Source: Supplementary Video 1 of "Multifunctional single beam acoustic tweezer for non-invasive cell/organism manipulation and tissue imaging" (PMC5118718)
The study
The authors build a small, tightly focused 60 MHz ultrasound transducer (f-number 0.6), driven in short bursts, and test what its beam does to single cells and to larger biological objects. The transducer is held on a motorised three-axis stage and can be moved sideways.

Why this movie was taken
It is the red blood cell test. Washed red blood cells from a healthy human donor (each about 8 µm across) are suspended in Alsever's solution above an acoustically transparent film and viewed through a microscope with a CMOS camera. It is a single greyscale view; no stain or fluorescent marker is described for this test. The large bright, roughly circular area is the projection of the transducer, so its position shows where the device is. Stated drive settings: 60 MHz, 20 V peak-to-peak, 0.2% duty cycle, 1 kHz pulse repetition. Recording was at 10 frames per second; playback speed, when the beam is on and a scale bar are not given.

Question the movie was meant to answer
How, if at all, do the positions of individual red blood cells, targeted or neighbouring, change when the transducer is moved?

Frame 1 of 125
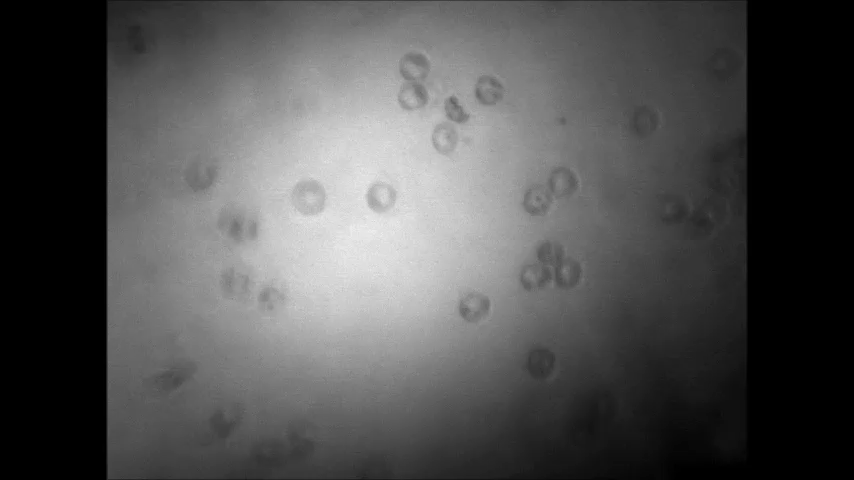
These are human red blood cells: flexible discs without a nucleus, packed with haemoglobin and bounded by a membrane on a spectrin-actin skeleton. They cannot crawl or swim, so any displacement must come from gravity, Brownian motion, fluid flow, contact with neighbours or the sound field. Alsever's solution, a citrate-glucose saline, keeps them close to isotonic and fuelled. Red cells are known to be slightly denser and stiffer to compression than such a medium, so ultrasound can exert radiation force on them. At 60 MHz the wavelength in water is about 25 µm, roughly three cell diameters, so a tight focus might act on one cell and spare its neighbours; streaming would instead tend to carry several together.

The cells now look mostly intact and sparse. Many lie flat, showing a dark haemoglobin-rich rim around the thinner, pale centre of a biconcave disc. Some touch in pairs or a trio, perhaps loosely adhering or having simply settled together. One small, dark, irregular cell may be crenated, damaged or tilted. Blurred outlying cells probably sit at other heights. Two well-separated discs lie within the bright transducer projection, with no crowding around them. One frame cannot show whether the beam is on or any cell is held.

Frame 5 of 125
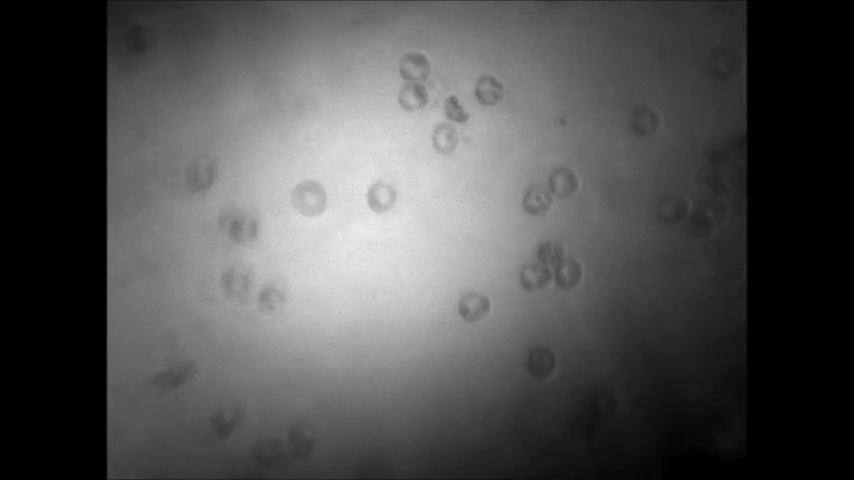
The red cells are essentially at rest: over these few frames (about 0.4 s if frames match the 10 per second recording), neither the two discs within the transducer projection nor their neighbours make a clear displacement. Any shift is a small fraction of a cell width, no more than frame-to-frame jitter. Brownian motion of a cell this large should be only a few tenths of a micrometre in that time, so near-stillness is expected for cells settled on or close to the film.

The touching pairs and the trio keep their spacing, and the cells show no common drift, which argues against appreciable bulk flow or streaming at their level. The projection has not clearly moved either, so this serves as a baseline. A stationary beam could already be holding one cell, and stillness cannot distinguish that from simple resting; a sideways move of the transducer would be the test.

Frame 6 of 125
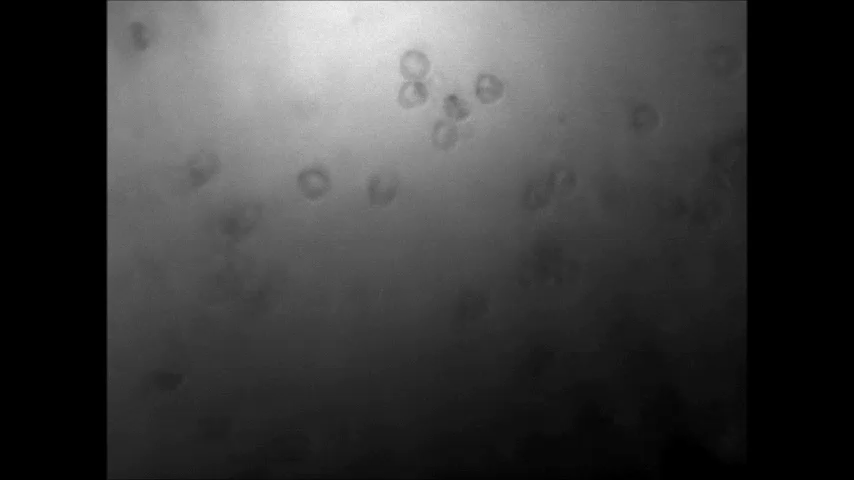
One red cell has begun to move differently from the rest: of the two discs that lay within the projection, the one farther from the crenated-looking cell shifts about half a cell diameter (roughly 4 µm), in the direction the transducer has just moved. Its companion, the touching pair, the crenated-looking cell and others across the field all shift by nearly the same, smaller amount, about 1.3 µm. Brownian motion is unlikely to produce the larger step this quickly.

The projection itself has jumped several cell diameters, so the disc is lagging rather than keeping pace. Radiation force from the focus may be drawing it along against viscous drag and film contact. The shared small shift is most simply an apparent one from the altered lighting angle, though weak common flow could contribute; subtracting it still leaves the disc about 3 µm of its own. Cells on the far side fade because the light has left them, not because they are lost. Continued travel by this disc alone would favour trapping.

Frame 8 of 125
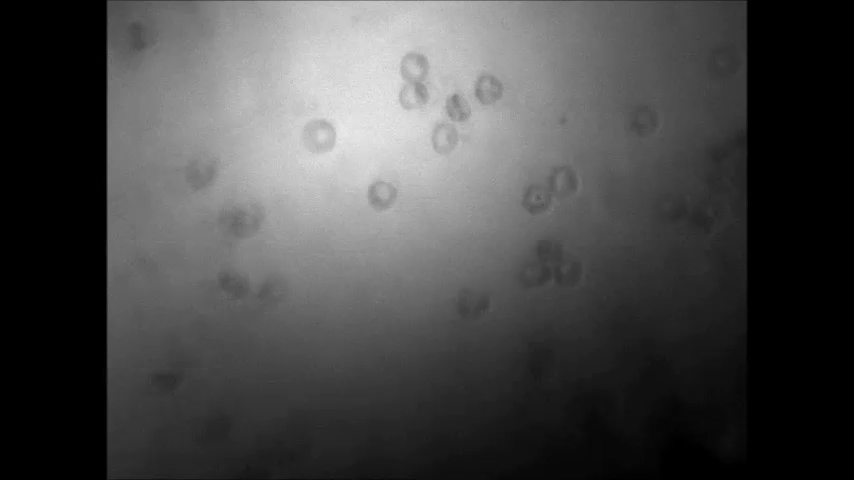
The red cell that began to move is now clearly being displaced alone. It travels about one cell diameter in the first step and roughly half a diameter in the next, about 12-13 µm in all, in the direction of the transducer's earlier jump. If frames are 0.1 s apart, the first step is roughly 85 µm/s. Its companion, some two diameters away, and the touching pair barely move. Bulk streaming at this level should have dragged those neighbours too, unless they are stuck to the film, so a localised radiation force, probably a trap near the focus, is the better explanation.

The companion's earlier shift partly reverses as the projection swings partway back, by the same amount as other settled cells, so that movement was probably mostly apparent, caused by the lighting angle. The mobile disc instead keeps advancing during this return, which suggests delayed motion, or a focus offset from the bright area. It stays round with a pale centre, showing no gross deformation; its fainter, broader outline may mean a change in height, though brighter light could contribute. Following a clear change of transducer direction would be the stronger proof of trapping.

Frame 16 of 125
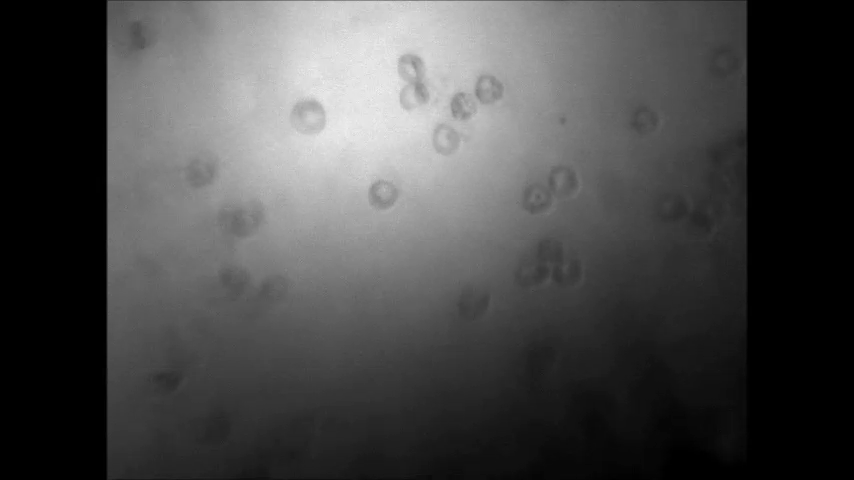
The mobile red cell finishes its advance and then parks. It bends about 45 degrees from its earlier heading and covers another 5 µm, slowing to a stop by frame 11. It then holds still to within jitter until frame 14, and creeps just over 1 µm in the last two frames. A cell this size has almost no inertia, so it moves only while pushed. The halt therefore suggests that the force came into balance, as when a lagging cell reaches the trap centre under a stationary transducer. Loss of drive or contact with the film could also stop it.

The companion stays put, again arguing against broad streaming. Two cells nearby do turn, however, while the transducer is still: the dark, irregular cell broadens and creeps about 0.8 µm away from the mobile disc, and one member of the touching pair becomes narrower and darker after frame 8. Lighting is unchanged while this happens, so both are probably tilting, through acoustic torque, weak local flow or thermal motion, and tilt now seems likelier than crenation or damage for the irregular cell. The parked disc remains round but broader and softer than its companion, probably because it sits at another height.

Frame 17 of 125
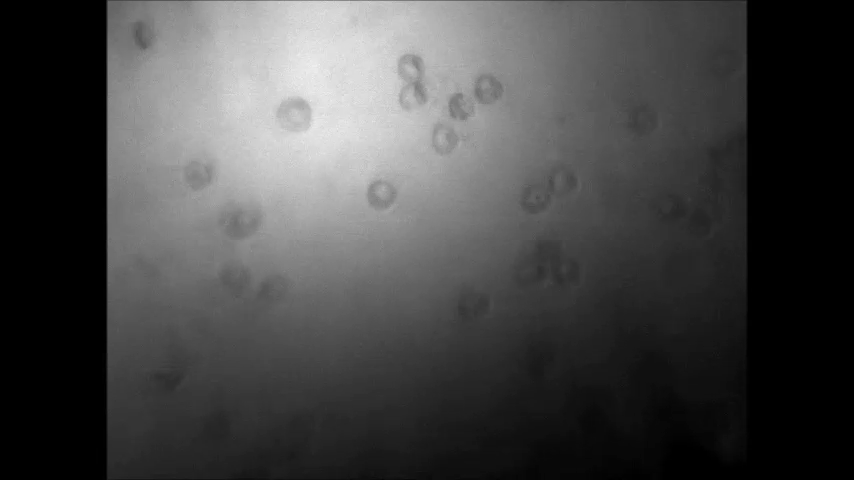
The mobile red cell is on the move again, and its restart follows the transducer. As the projection shifts to one side, this disc travels about 4 µm, half a cell diameter, in the same direction within a single frame. The tiny shift at the end of its rest was nearly at right angles to this, along a smaller step the projection had just made, so it too followed the device. Resting while the transducer was nearly still, then moving when it moved, is what a laterally trapped cell should do. It also makes firm adhesion to the film, or lasting loss of drive, less likely as the cause of the earlier halt.

The companion and the nearby cluster shift by no more than about 0.5 µm, which could be apparent as the lighting angle changes. Blurred cells ahead of the disc show only small, inconsistent displacements. The force therefore still acts selectively, with little sign of broad streaming. The disc stays round; its weaker central contrast probably reflects lighting or height rather than altered cell shape.

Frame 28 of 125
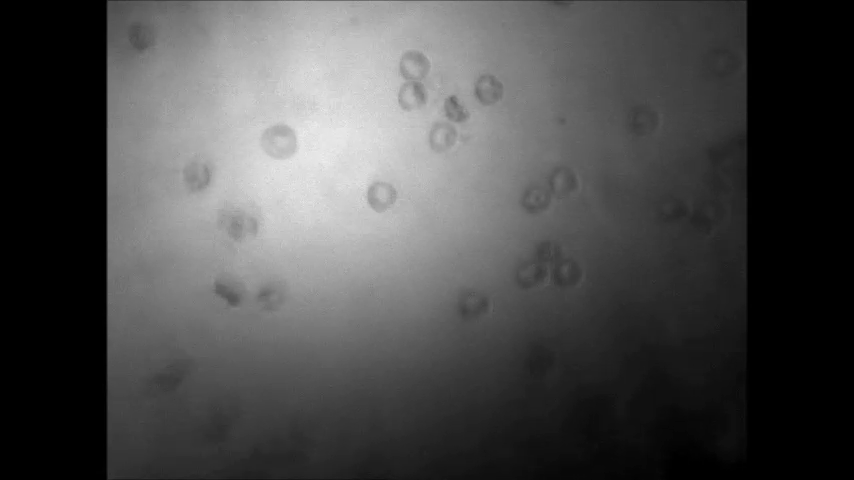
The mobile red cell now turns a corner with the transducer, giving stronger evidence of a lateral trap. It first continues about 3-4 µm along its previous heading and drifts slightly toward one side. Then, as the projection swings back across that heading, the disc reverses the drift and travels about 9 µm nearly at right angles to its earlier path, slowing briefly partway. A steady current or rolling under gravity would not readily switch direction with the device; a restoring radiation force around a moving focus would.

The companion, about three to four diameters away, stays almost fixed. However, a blurred cell farther ahead shifts about 3-4 µm in the transducer's new direction and becomes dark and narrow, probably tilting. Weak flow or acoustic torque could turn it, though changing light may exaggerate this, so selectivity may not be perfect. The irregular cell looks narrow again, so its earlier flattening did not last; its orientation probably fluctuates.

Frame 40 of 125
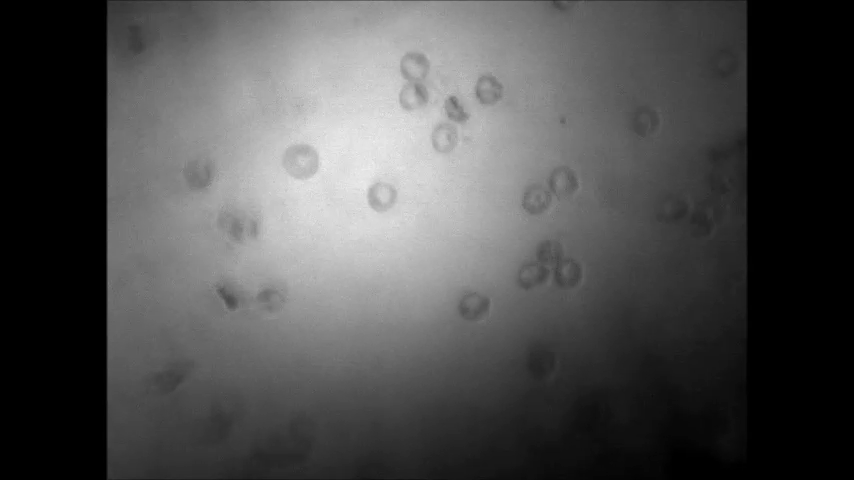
The red cell is now being steered along a new path in steps, as expected of a cell held in a moving lateral trap. It first continues about 5 µm along the heading it took after the last corner, in two moves separated by a pause. It then turns roughly at right angles and travels another 5 µm or so, again with a pause, back toward its companion's side. The transducer projection makes the same two-part shift, so the disc has partly undone its first displacement. A steady current would not do this. The pauses probably reflect stepped stage motion, with drag stopping the cell whenever the trap stops.

The companion stays within jitter although the disc has closed to about three diameters, so its freedom from the force holds at that range. The touching pairs and trio also keep their places. The dark, narrow cell on the far side shifts slightly and narrows further, while a distant blurred cell also narrows. Both are probably tilting, though fading light may exaggerate the latter. The disc keeps its pale centre and round outline, with no visible deformation.

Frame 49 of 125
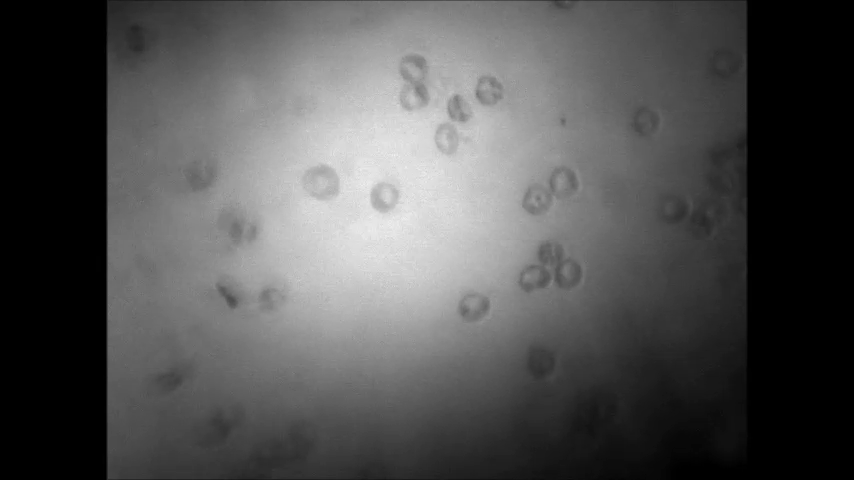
The trapped red cell follows another two-part route. It first creeps just over 1 µm along its last heading, rests at frames 42-43, then jumps about 3.5 µm in a single step by frame 44, completing a run of about 5 µm. After another short pause it turns nearly at right angles and travels about 5-6 µm, fastest in a single step between frames 46 and 47. The transducer projection shifts the same way on each leg, so the cell's path continues to follow the device, as a lateral radiation-force trap would predict.

The companion is now only about two diameters away centre to centre, and lies nearer the middle of the bright projection than the trapped disc does, yet shifts less than 1 µm, which changing light could explain. Either the focus is offset from the bright centre and acts very locally, or the companion is held by the film. The irregular cell broadens between frames 43 and 45 and partly narrows again by frame 49 while the transducer is still, so it is probably tilting; the pairs and trio keep their places. The trapped disc's ring looks slightly uneven at the end, perhaps from a small tilt or oblique light; its pale centre persists, without clear deformation.

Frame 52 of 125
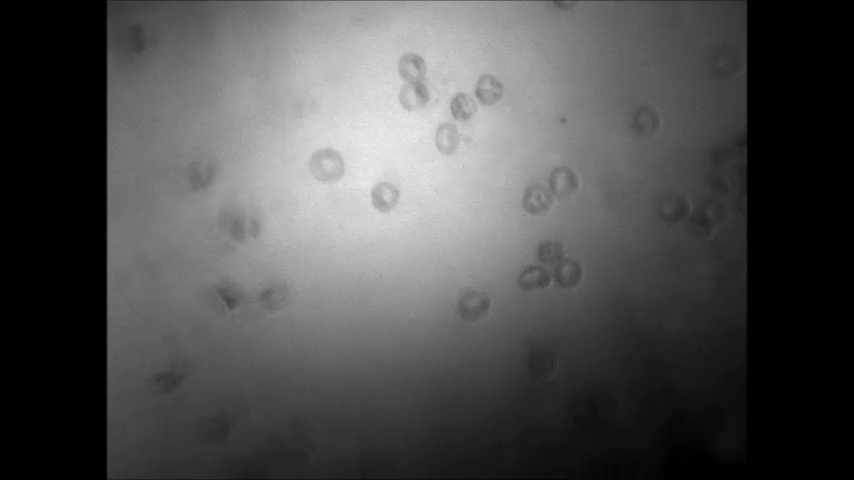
The trapped red cell reverses with the transducer. It stays parked to frame 50, edges under 1 µm back by frame 51, then jumps about 4 µm in one step, nearly straight back along its last leg, as the projection swings back the same way. Neither a steady current nor inertia would produce such a reversal, so it is stronger evidence for a moving restoring force than the earlier corners. If frames are 0.1 s apart, the jump is roughly 40 µm/s. Drag on a free disc at that speed would be around 2 pN, and more near the film, so the trap probably supplies at least a few piconewtons laterally.

The companion, still about two diameters away, stays within jitter, so the motion remains selective. The irregular cell, however, shifts just under 1 µm and broadens during that same step. Tilting under a weak flow pulse or acoustic torque is possible, but the lighting changed too. The trapped disc's ring looks even again, so its earlier asymmetry was transient rather than lasting deformation.

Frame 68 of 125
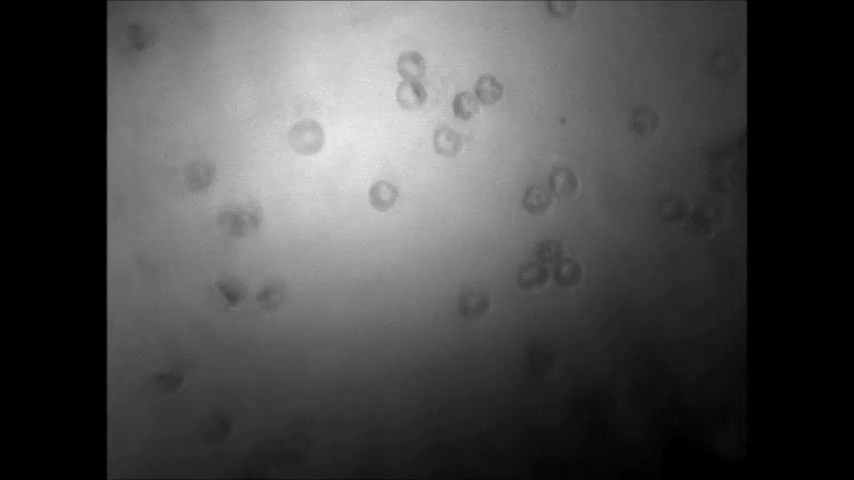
The trapped red cell makes a second reversal with the transducer, again showing that the force on it moves with the device. It first continues about 6 µm along its last heading (to frame 57), rounds a corner by frame 60 and travels sideways, about 7 µm in all by frame 63. It then turns back on nearly the same line, about 2 µm by frame 65 and another 9 µm by frame 68, over half of that in one frame. If frames are 0.1 s apart, this averages some 30 µm/s and peaks near 50. The projection swings out and back likewise. Neither a steady current nor inertia would give such a reversal.

The companion and the touching pairs and trio, all beyond about two diameters, shift by no more than about 1 µm. The irregular cell broadens and shifts about 1 µm, continuing to change while the transducer rests before frame 57, so it is probably tilting flatter again.

Blurred far-side cells smear as the light moves off and sharpen when it returns, so lighting shapes part of their outline. The dark, narrow one stays narrow throughout, however, and looked much broader at frame 5 under similar light, which supports a real tilt. The trapped disc stays round, but its fainter, broader ring may mean it sits at a different height.

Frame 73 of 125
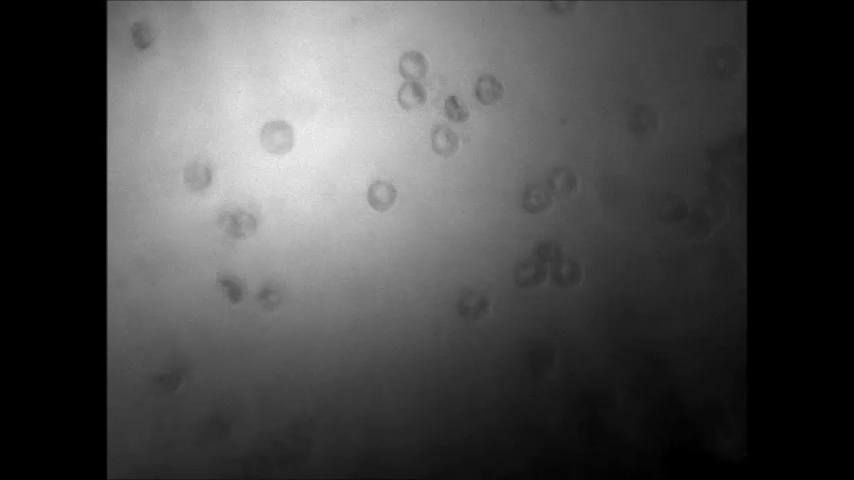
The trapped red cell is carried about 8 µm, one cell diameter, in a nearly straight line as the transducer projection shifts the same way. It advances in bursts: about 1.5 µm, then roughly 3 µm between frames 70 and 71 and again between 72 and 73, nearly stopping between them. This fits drag halting the cell whenever a stepping trap pauses.

The blurred cells ahead, now about three diameters away, are neither pushed nor drawn in, and the companion behind shifts less than 1 µm, so the force still looks local. The irregular cell is an exception: its centre creeps about 1.5 µm in the transducer's direction, and it separates slightly from its neighbour and becomes narrow and dark. Nearby cells hardly move, so this is probably tilting with a small real displacement, perhaps from acoustic torque, a weak flow or loose attachment to the film. The trapped disc's pale centre is fainter, probably through lighting or height, without clear deformation.

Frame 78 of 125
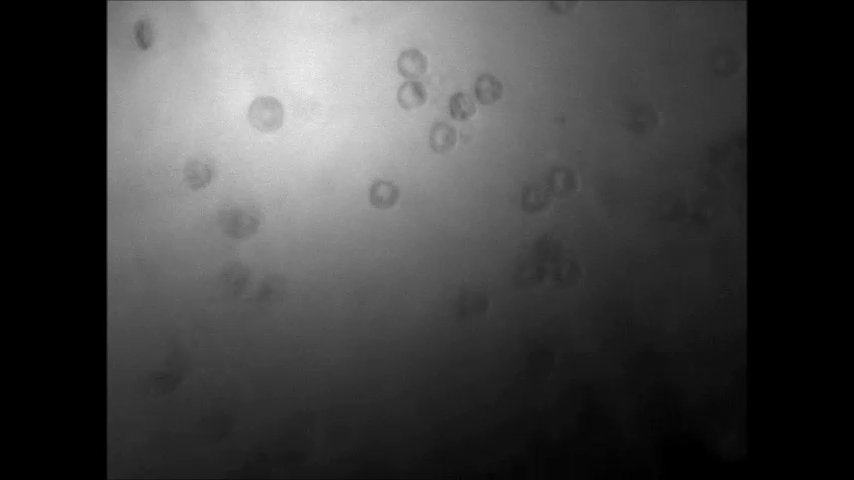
The trapped red cell turns another corner with the transducer. It first finishes its previous heading with a single step of about 2.5 µm, nearly stops by frame 75, then travels about 6 µm almost at right angles. It moves fastest between frames 76 and 77, at nearly 3 µm in one step, then slows. The projection shifts the same way, so a restoring force centred on the moving beam again explains the path.

The nearest blurred cell, about three diameters away, stays put, and the companion, now nearly five diameters behind, shifts less than 1 µm, so the force still looks local. The irregular cell broadens and returns just under 1 µm toward its neighbour, undoing part of its last shift. That reversal makes my earlier drift more likely a tilt than lasting transport. Blurred cells on the receding side lose contrast abruptly as light leaves them, so their apparent change of shape is ambiguous. The trapped disc stays round and broad, with a faint pale centre and no clear deformation.

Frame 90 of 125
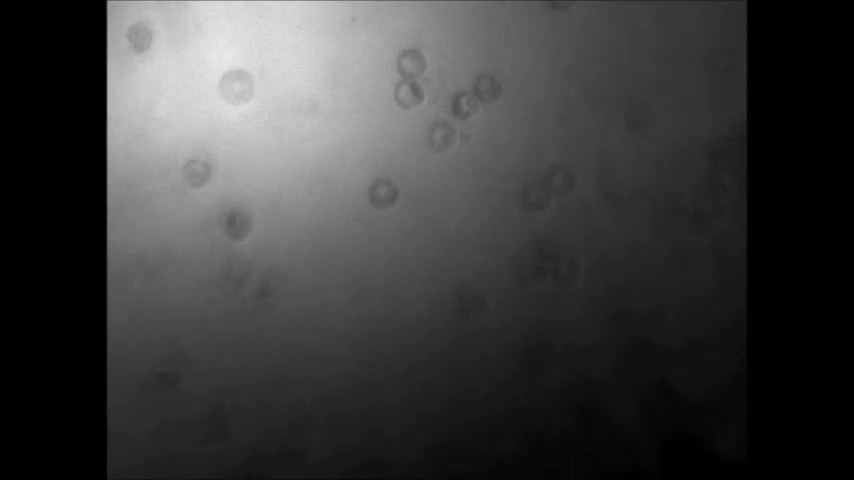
The trapped red cell rounds another right-angled corner with the transducer. It first continues about 7 µm along its last heading, slowing by frame 84, then turns and travels about 8 µm sideways in two steps of roughly 4 µm, one by frame 86 and one after frame 88, with a near-complete rest between. The projection shifts, pauses and shifts again with it, so a lateral restoring force balanced by viscous drag still explains the path. The disc stays round and pale-centred.

The companion and the touching pairs keep their places, as does the small blurred cell about three diameters from the disc, so there is no sign of common flow. A blurred cell beyond it becomes compact and darker by frame 86, coinciding with the light's sideways step; lighting or a tilt could explain this. The dark, narrow cell ahead broadens by frame 90 as the beam nears, probably tipping flatter through thermal motion, weak flow or acoustic torque, but is not clearly drawn in.

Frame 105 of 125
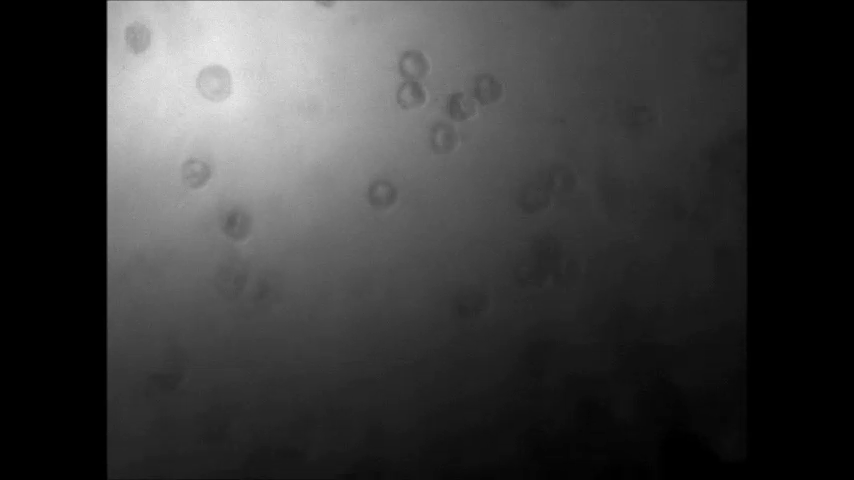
The trapped red cell reverses again with the transducer, now on a short out-and-back leg. It continues along its last heading in uneven bursts: about 2-3 µm by frame 93, another 3-4 µm by frame 95, almost nothing by frame 97, then about 3 µm more, reaching roughly 10 µm in all at frame 102. By frame 105 it has turned back about 3 µm. The projection swings out and back likewise, so a restoring force that moves with the beam still explains the path better than any steady current.

The two nearest cells, each about three diameters away, and the more distant companion stay within about 1 µm, so the trap still spares these neighbours. From frame 103 the edge of another dark cell appears at the border of the field, over four diameters from the disc; too little of it shows to say what moves it. The irregular cell changes outline with under 1 µm of travel, probably by tilting. The dark cell that tipped flatter earlier has kept its breadth. The trapped disc remains round but broader and fainter than most, consistent with a different height rather than demonstrable deformation.

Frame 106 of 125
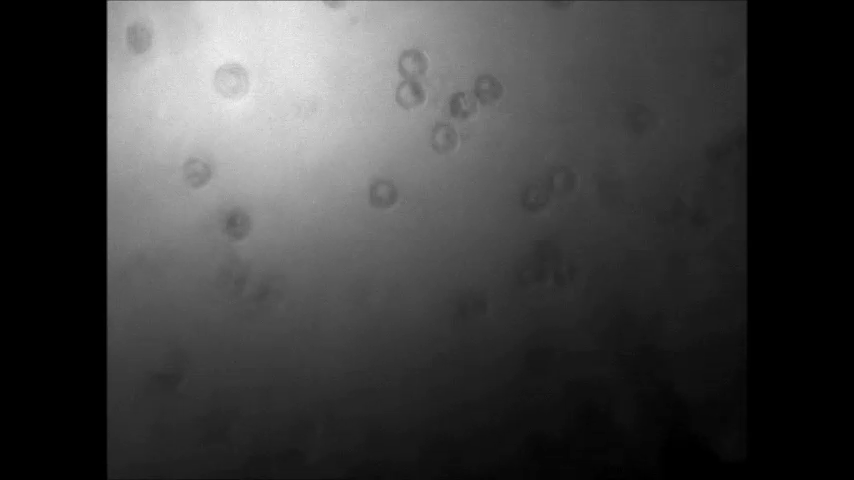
The trapped red cell speeds up on its return leg, moving about 5 µm, a little over half a diameter, in one frame as the transducer projection shifts the same way. If frames are 0.1 s apart, that is about 50 µm/s. By the earlier drag estimate, the lateral force is probably around 2-3 pN, and more if the film adds drag. The cell turned with the beam and then accelerated with it, as expected if radiation force pulls it toward a focus moving ahead of it.

The two nearest cells, now over three diameters away, shift less than 0.5 µm, and the companion stays within jitter, so these neighbours show no sign of flow dragged along by the disc. The dark cell at the border of the field is less indifferent: its visible edge shifts about 2 µm the same way in this step, though most of the cell is still out of view. The irregular cell shifts under 1 µm, within its usual wobbling. The trapped disc remains round, with a slightly clearer ring around its pale centre. This could reflect a small change in height or the brighter light, and there is no demonstrable deformation.

